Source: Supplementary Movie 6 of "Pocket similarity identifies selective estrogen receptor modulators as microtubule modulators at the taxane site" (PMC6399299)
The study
The authors test whether selective estrogen receptor modulators (SERMs), compounds known for acting on the estrogen receptor, also act on microtubules, and what they do to the growth and survival of cultured human cells.

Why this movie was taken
It is one of a set of live-imaging movies of hTERT-RPE1 human epithelial cells, each with a different compound or with the vehicle DMSO. Here the cells are in 50 µM OB7, a SERM of the OBHS class. Drug and YOYO-3 dye were added 20–30 min before the first frame. Red is YOYO-3, used to count dead cells. Green fills the cells; the paper does not say what the green label is. Single field, IncuCyte Zoom, 10x objective, 37 °C, 5% CO2. The printed clock runs from day 0, 0:00 to day 2, 4:00 (52 h) over 14 frames, so about 4 h apart if evenly spaced. Field 1.70 x 1.27 mm; scale bar 300 µm.

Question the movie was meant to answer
How do cell number and cell death change over about two days in this compound?

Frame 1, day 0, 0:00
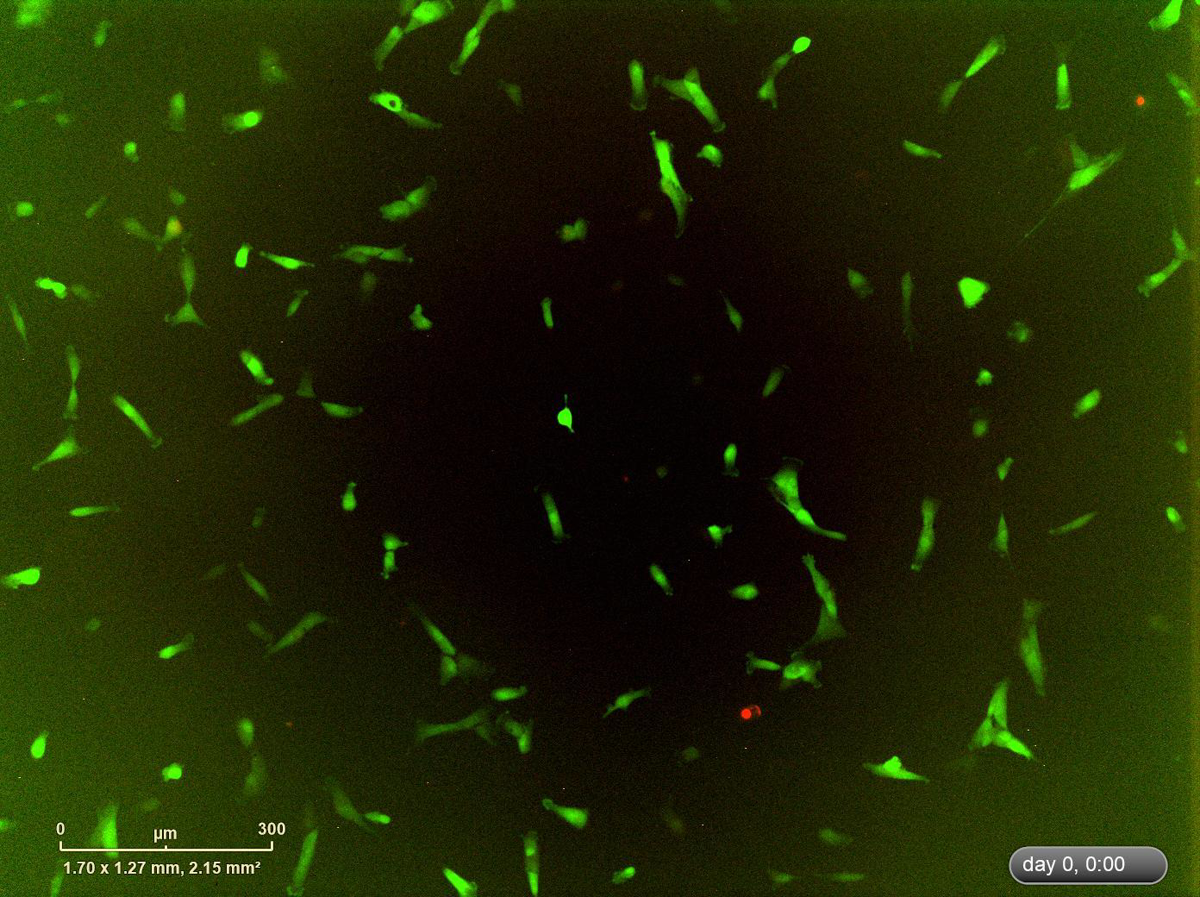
These RPE1 cells are mostly alive and attached as singles, pairs and small clusters, with plenty of free surface to divide into. RPE1 is a non-cancerous retinal pigment epithelial line immortalised with telomerase. In other work it doubles roughly once a day, and at low density its cells are motile and polarised. Microtubules organise that polarity and, in mitosis, build the spindle. A compound that disturbs them could hold cells rounded in mitosis through the spindle checkpoint, let them exit without dividing properly, or kill them. OB7 might also act through the estrogen receptor or by general toxicity, which cell counts alone cannot separate.

YOYO-3 cannot cross an intact plasma membrane, so it lights up DNA only in cells whose membrane has failed. Here it clearly marks just a few among roughly a hundred cells, a low starting level of death. Many living cells are spindle-shaped or forked, and one trails a thin process about 100 µm long, so they still hold polarised shapes. Others are short, compact and bright; these could be mitotic, incompletely spread, or already retracting after 20–30 min in drug. Without a pre-drug frame I can't tell which. Uneven label brightness probably reflects differing label content and cell thickness.

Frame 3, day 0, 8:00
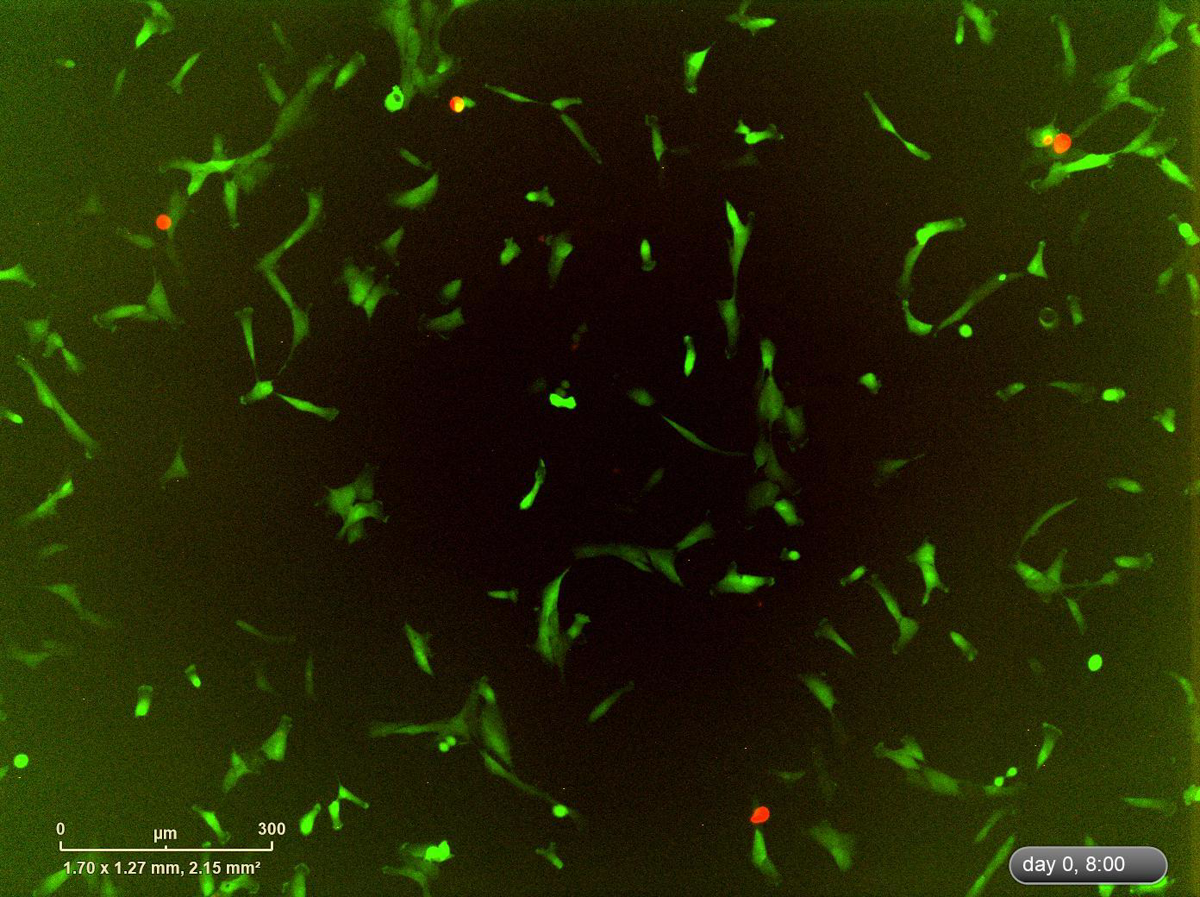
The RPE1 cells are still spreading, migrating and dividing after 8 h in OB7, so the drug has not collapsed the population's polarity. Many of the compact shapes have given way to long, tapered or forked cells, often joined in chains and clusters, which suggests that at least some were incompletely spread at the start rather than retracting. Long, polarised shapes usually need some working microtubules, though partial interference would not show here.

Several smooth, bright spheres 16–19 µm across exclude YOYO-3, so their membranes are intact; they are probably mitotic cells. At least two pairs of equal lobes, each about 11 µm across, are probably new daughters, and one pair is still joined by a thin bridge, as expected late in cytokinesis. A two-way division this early argues against an immediate block, but frames 4 h apart cannot show whether mitosis is prolonged. Cell number seems slightly higher, through division, migration into the field or both.

YOYO-3 marks five corpses at four sites, up from two or three at the start, and the rise came in the first 4 h. At one site a small corpse present from the start now touches a larger one whose membrane had failed by 4 h; these look like two dead cells brought together. Death therefore remains low.

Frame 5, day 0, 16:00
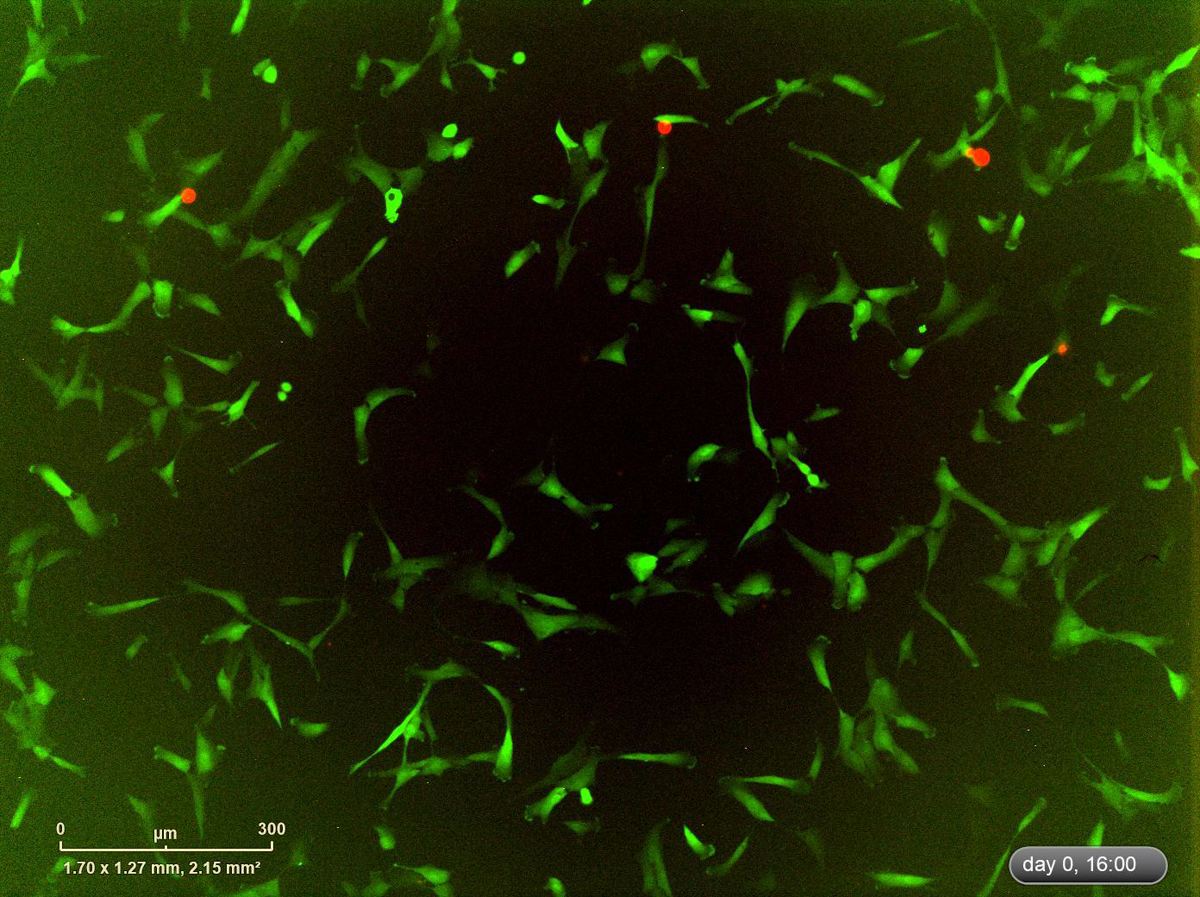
The RPE1 population is still growing in OB7. The field holds more attached cells, by roughly two fifths since 8 h, and they link into longer chains and branched groups while keeping tapered or forked shapes. They also rearrange extensively, so motility is intact. Bright round cells remain sparse rather than building up, and a pair of equal lobes, each about 11–12 µm across, sits in the left half of the field like new daughters. Over 16 h a strong spindle poison would probably have trapped many cells in mitosis, so this argues against a potent, lasting arrest; a shorter delay could still be missed between frames.

YOYO-3 marks four sites, so death is not rising, although one earlier corpse was lost past the field edge. One new signal appears about 45 µm from where a hollow, YOYO-3-negative body sat at 8 h, suggesting a cell already failing then whose membrane gave way after 12 h. That body was therefore probably not mitotic. A bright cell with one dark hole still excludes the dye. It can be followed from the first frame, where it already had the hole, so the hole formed within the first half hour of treatment or before it. Persisting corpses lie against living cells and shift position, perhaps carried by them or being engulfed.

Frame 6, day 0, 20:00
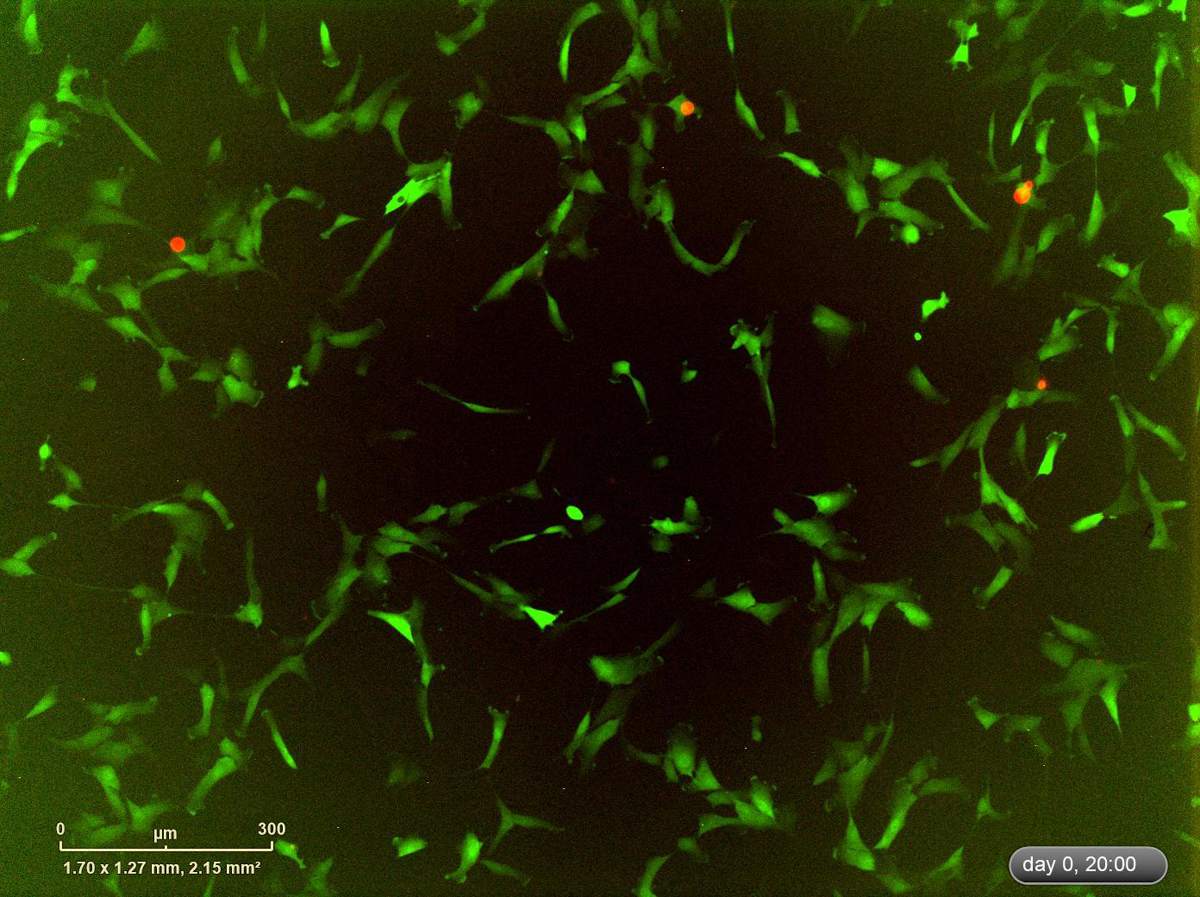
The RPE1 cells are still dividing, migrating and surviving after 20 h in OB7. Attached cells look slightly more numerous and have regrouped into new chains and arcs, with long processes and broad leading edges intact. Most of the bright round cells seen at 16 h are gone without new YOYO-3 signals in their place, and only a couple of large round or oval cells are present now. This fits cells passing through mitosis and re-spreading, though 4 h gaps prevent tracing each one and could hide a modest delay.

YOYO-3 still marks about four corpses, apparently the same ones, so no new death is evident. They have moved roughly 40–80 µm in differing directions and remain beside living cells, which supports local carriage rather than a shift of the whole field. Where the vacuolated cell sat, a bright, spread cell with dark holes excludes the dye; if it is the same cell, it has survived and re-spread. A dye-negative body about 10 µm across persists, probably a cell fragment rather than a mitotic cell.

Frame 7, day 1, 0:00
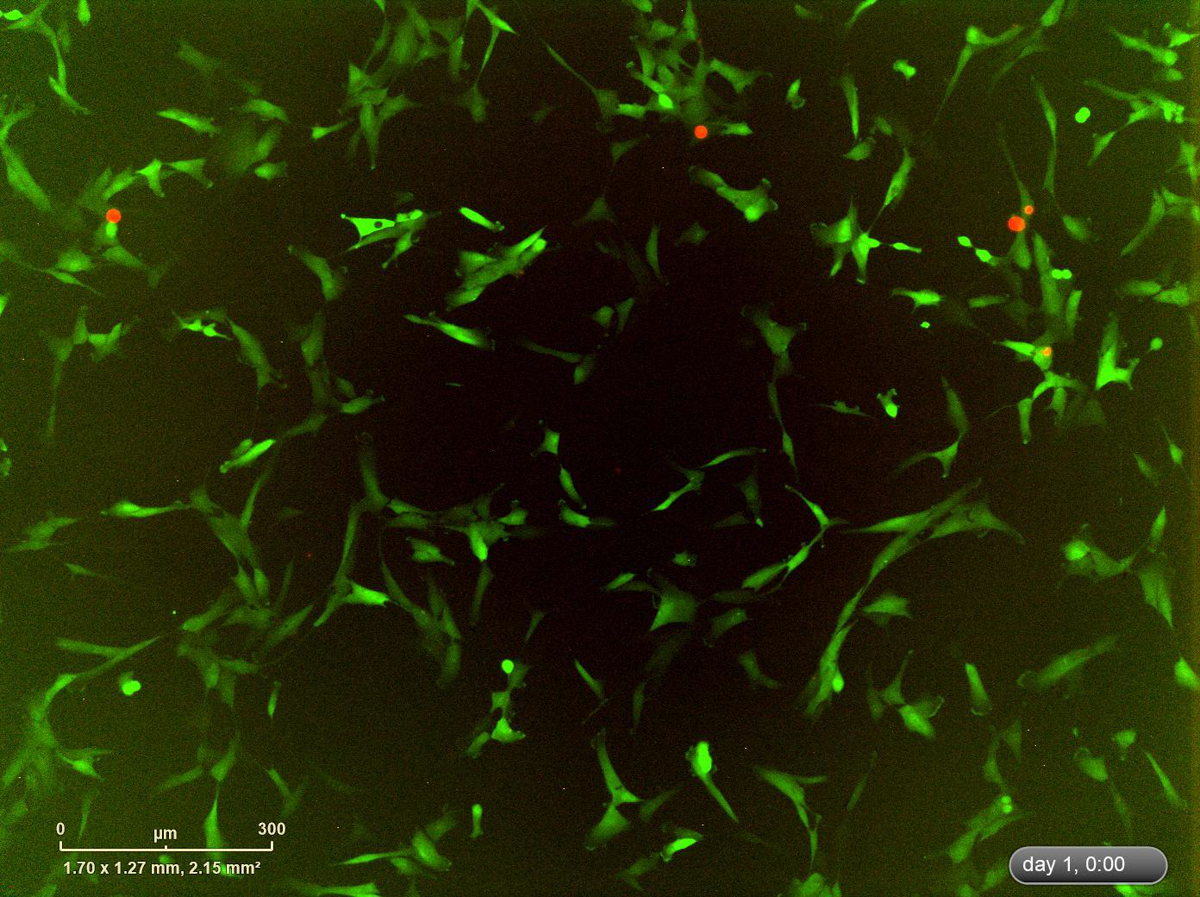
The RPE1 cells are still dividing after 24 h in OB7, and several again look caught in the act. In the crowded group near the touching corpses, two equal, smooth lobes about 14 µm across sit pressed together like new daughters late in cytokinesis. A similar compact doublet lies farther toward the field edge, and a nearby bright, tapered pair may be daughters starting to re-spread. If so, these cells built a two-poled spindle and a cleavage furrow, which strengthens the case from the earlier pairs against strong microtubule disruption. Chromosome errors would not show in this label, and single frames cannot rule out apoptotic fragments.

The number of attached cells has barely changed since 20 h, but the chains have reorganised again without round cells building up. YOYO-3 still marks the same four sites. The large and small corpses that had lain together since 8 h are now slightly apart, so the fifth spot is not a new death. The probable vacuolated survivor remains spread and dye-negative.

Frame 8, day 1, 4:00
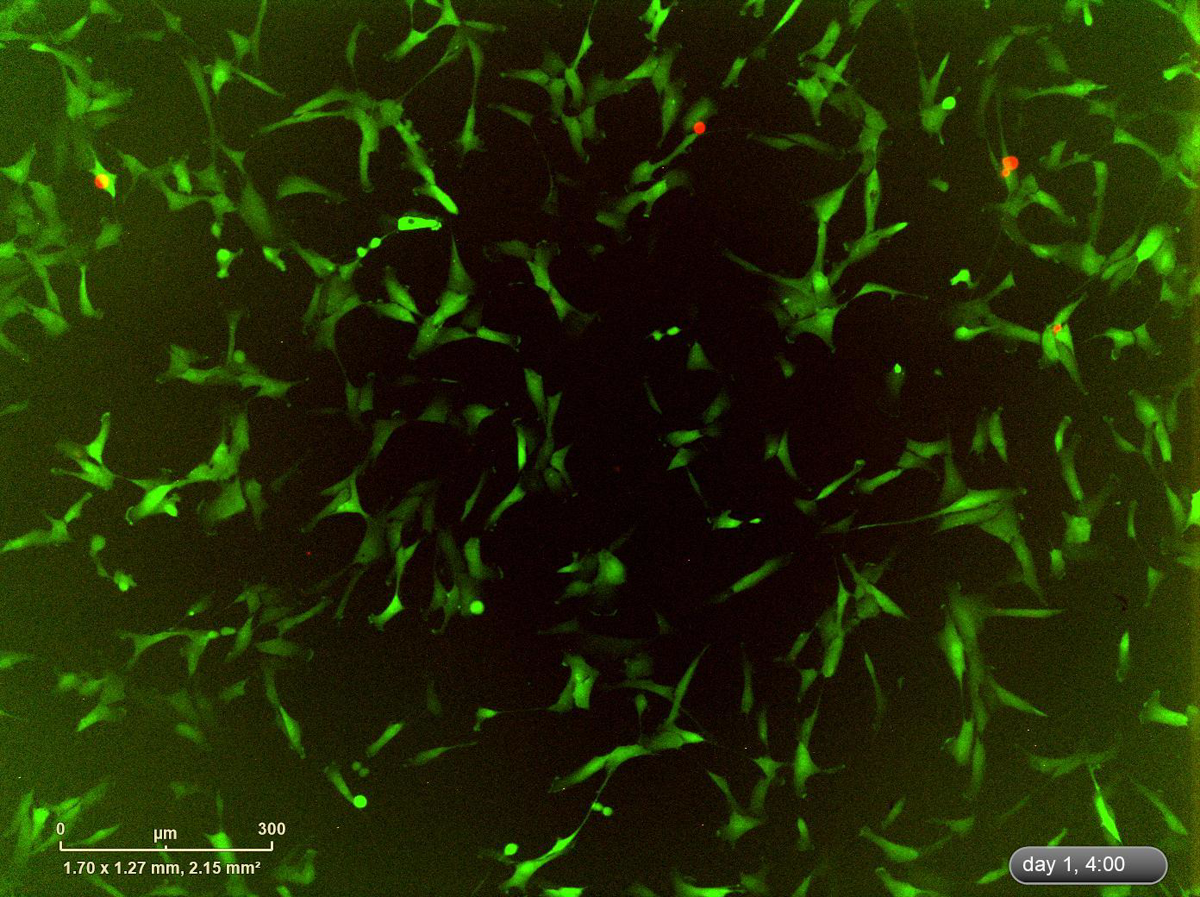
The RPE1 population keeps growing in OB7, and the attached cells now look clearly more numerous than at 24 h, by about a fifth and in both halves of the field. Division probably contributes most, though migration into the field may add to it. The compact doublets of 24 h have gone without leaving new YOYO-3 signals, as expected if daughters separated and re-spread, but they cannot be traced individually. At least four new pairs of small, equal bodies, about 9–13 µm across, have appeared, two near the centre and lower field and two in the left half, one of them joined by a thin bridge. They are probably fresh daughters, so divisions are under way in several places at once. Only a few large round cells are present, so mitotic cells are still not accumulating.

YOYO-3 marks the same four sites, so no new membrane failure is evident. The two paired corpses touch again and have moved about 85 µm, while another corpse now overlies a bright living cell, consistent with carriage or engulfment.

The probable vacuolated cell has drawn out into a smooth body about 64 by 16 µm that still contains a hole and excludes the dye. The small round bodies beside it are one of the new pairs, so they need not be fragments shed by a failing cell.

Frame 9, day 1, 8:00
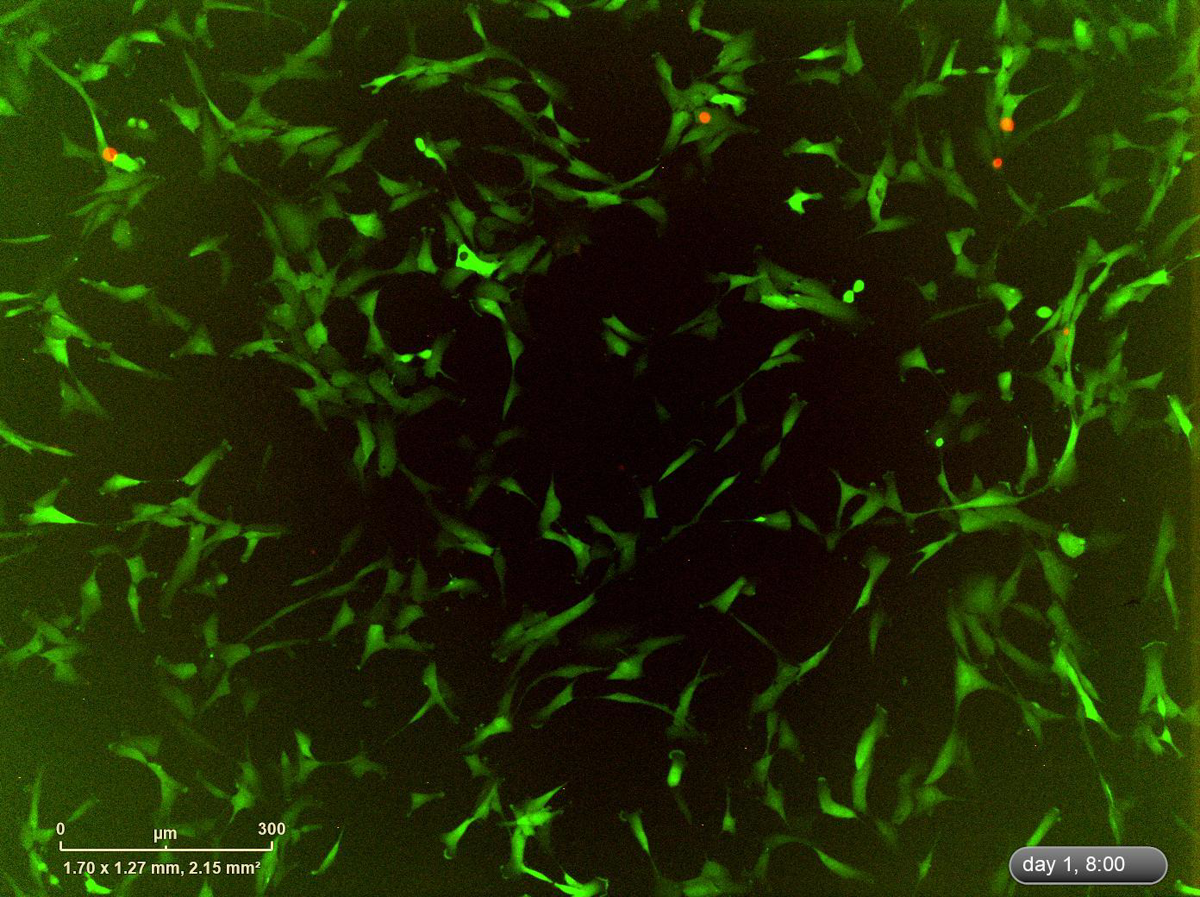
The RPE1 population continues to divide and migrate after 32 h in OB7, with attached cells modestly more numerous and now gathering into denser groups, most clearly the broad patch left of centre. Such grouping probably reflects both division and motile cells meeting and staying in contact. The isolated round cells seen at 28 h have mostly gone without new YOYO-3 signals where they sat. A bright doublet of equal lobes about 14 µm across, beside the group right of centre, is probably a new pair of daughters, and in the patch left of centre two equal bodies about 12 µm across have moved apart, still linked by a thin thread, as daughters do while re-spreading. Mitotic cells still do not accumulate, though a modest delay could be missed.

YOYO-3 marks no clear new death: the extra spot is the smaller of the two paired corpses, now about 55 µm from the larger. The larger one has shrunk from about 33 µm across at 8 h to about 22 µm. The probable vacuolated cell has broadened again, kept its dye-negative hole and moved roughly 90 µm, so its narrower shape at 28 h was an ordinary shape change rather than early death.

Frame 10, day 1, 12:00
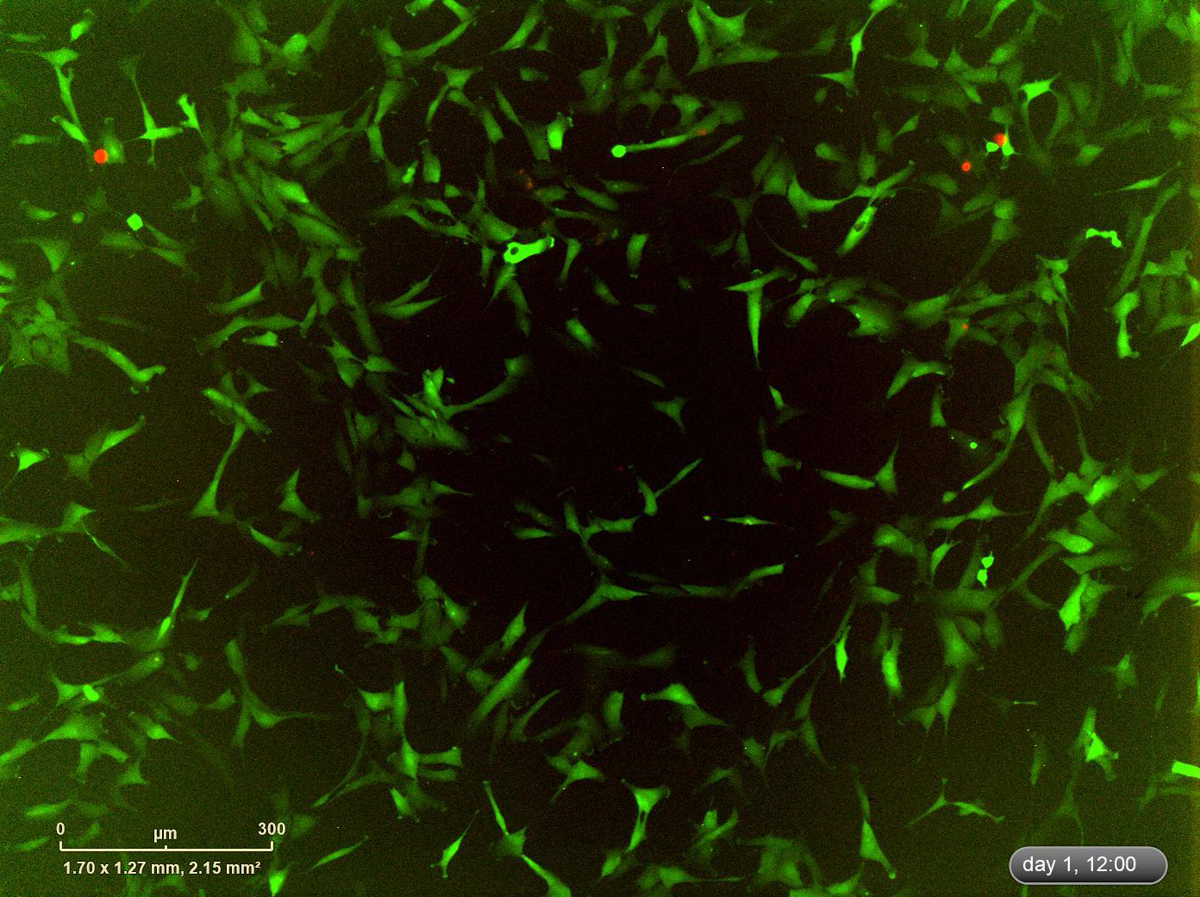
The RPE1 population is still expanding after 36 h in OB7. Attached cells are more numerous than at 32 h, and they fill in the upper field and the groups on the right, where cells that were loosely chained now form a denser network. The doublet right of centre has gone without a new YOYO-3 signal, as expected if its daughters re-spread. Another bright pair, in the lower-right group, has pointed rather than smooth lobes, so these are probably daughters starting to flatten, though retracting cells could look similar. Few large round cells are present, so mitotic cells still do not accumulate.

YOYO-3 shows no clear new death, and some corpses are disappearing. The one in the upper central group had shrunk from about 24 µm across at 4 h to 19 µm at 32 h, and is now only a weak 10 µm remnant with faint, granular signals scattered beyond it. The corpse that appeared at 16 h among the right-hand cells has gone from about 17 to 9 µm, if the spot now seen is the same one. The upper-left corpse keeps its full size, so dye fading alone would not explain this. RPE1 cells are known to engulf dead cells (PMC10356898), and digestion by neighbours is probable here, though fragmentation or detachment remains possible. Spot counts can therefore underestimate cumulative death. The probable vacuolated cell remains spread and dye-negative, about 70 µm from its last position.

